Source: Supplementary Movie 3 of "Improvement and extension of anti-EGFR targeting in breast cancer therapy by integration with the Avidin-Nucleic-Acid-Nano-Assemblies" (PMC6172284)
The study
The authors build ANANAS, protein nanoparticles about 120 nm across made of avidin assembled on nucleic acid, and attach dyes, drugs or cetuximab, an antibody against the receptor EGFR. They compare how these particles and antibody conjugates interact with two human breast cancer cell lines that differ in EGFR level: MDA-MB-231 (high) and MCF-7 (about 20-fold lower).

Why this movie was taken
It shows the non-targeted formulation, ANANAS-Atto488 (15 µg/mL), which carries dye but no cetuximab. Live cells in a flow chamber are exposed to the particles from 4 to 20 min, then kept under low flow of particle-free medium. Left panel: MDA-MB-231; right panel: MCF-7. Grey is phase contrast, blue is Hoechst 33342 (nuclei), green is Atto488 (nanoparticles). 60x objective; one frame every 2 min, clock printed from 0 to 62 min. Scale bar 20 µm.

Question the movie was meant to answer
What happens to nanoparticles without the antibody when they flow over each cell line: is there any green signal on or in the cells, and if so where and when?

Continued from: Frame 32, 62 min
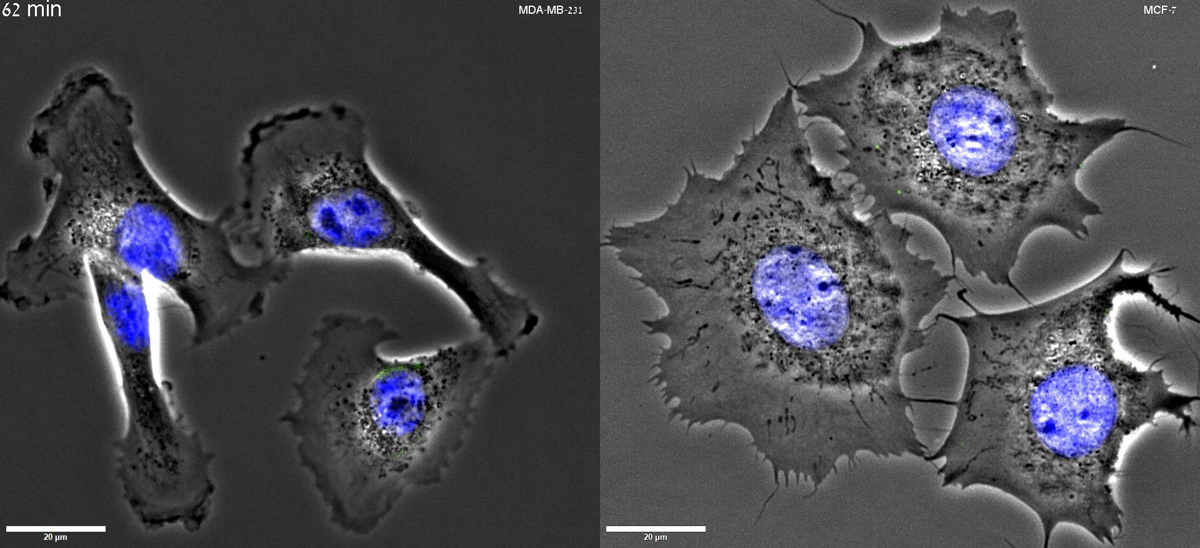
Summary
Receptor-targeted uptake needs a ligand that holds a particle at the cell surface. Without cetuximab, these particles must rely on nonspecific sticking or fluid engulfment. Before exposure (0-2 min), Atto488 signal was near zero apart from a faint streak and speck in MDA-MB-231. From 4 to 20 min, free particles saturated medium and cells alike, so binding could not be judged. By 22 min the signal had collapsed, and neither line accumulated particles through 62 min.

The MDA-MB-231 cells stayed active throughout. The middle cell's arm thinned, then recoiled at 26-28 min, probably as actomyosin tension overcame its adhesions. Its neighbour's lamella took over the space, and the middle cell's foot advanced the other way. The upper-left cell also stretched a lobe away from its neighbours by roughly 10 µm after 22 min, and the elongated cell's nucleus travelled about 15 µm over the hour toward a broad front that moved little. The compact cell flattened by about 12-20 min and later drew in parts of its margin. The MCF-7 cells stayed spread, but the lower cell withdrew its free edge from early in exposure and shifted its nucleus about 9 µm away from it. One cleft closed by 22 min, while gaps between the cells widened later. Membrane activity alone therefore did not produce visible particle loading.

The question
Untargeted particles flowed over both lines without detectable widespread retention. The Atto488 signal at 4-20 min is mostly particles in the medium, and its disappearance at 22 min is the key evidence. Later signal is sparse. A juxtanuclear patch in the compact MDA-MB-231 cell, from 30 min and clearest at 38-50 and 58-60 min, rises and falls too abruptly for steady uptake. At 60 min it brightens together with a spot in another cell and a streak resembling the one present before exposure, so autofluorescence probably contributes. In the upper MCF-7 cell, a few sharp dots appear only after exposure and follow the cell; they may be a handful of retained particles.

The movie answers clearly that lasting bulk capture is absent in both lines (22, 46 and 62 min). It answers only partly on weak, reversible binding or rare uptake, with four MDA-MB-231 and three MCF-7 cells. Companion movies supply the positive comparison: cetuximab-bearing particles at the same concentration, after shorter exposure, leave puncta over roughly 3-5% of the field, against at most 0.2% here. That supports a need for the antibody, though display settings may differ between movies. Some EGFR-low MCF-7 cells also loaded heavily with the targeted particles, so low EGFR reduces capture less simply than an on-off switch would.

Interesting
First, the middle MDA-MB-231 cell loses its arm and moves away as its neighbour advances. This could be contact inhibition of locomotion, or chance repolarisation. The movement is clear, but the cause is uncertain. Tracking many collisions against isolated cells, with and without ROCK inhibition, would test it.

Second, a circular ruffle 5-6 µm wide forms in MDA-MB-231 at 58-60 min and opens to about 9 µm by 62 min, after particles have gone. Closure into a macropinosome is not seen, so confidence that it engulfs anything is low. Imaging LifeAct with fluorescent dextran, with and without EIPA, would test whether such rings take up fluid.

Third, the lower MCF-7 cell's edge draws in and then, from 42 min, sends out dark spikes, while MCF-7 perinuclear zones look more granular by 46-62 min than at 0 min. Edge withdrawal with trailing strands also occurs in the companion MCF-7 movie with targeted particles, so it is not specific to this formulation. Flow, light or Hoechst stress, vesicle build-up or mitochondrial fragmentation could contribute. Edge withdrawal is clear; the granularity may partly reflect focus. Dye-free, low-light, no-flow and particle-free controls with mitochondrial and lysosomal markers would separate these.

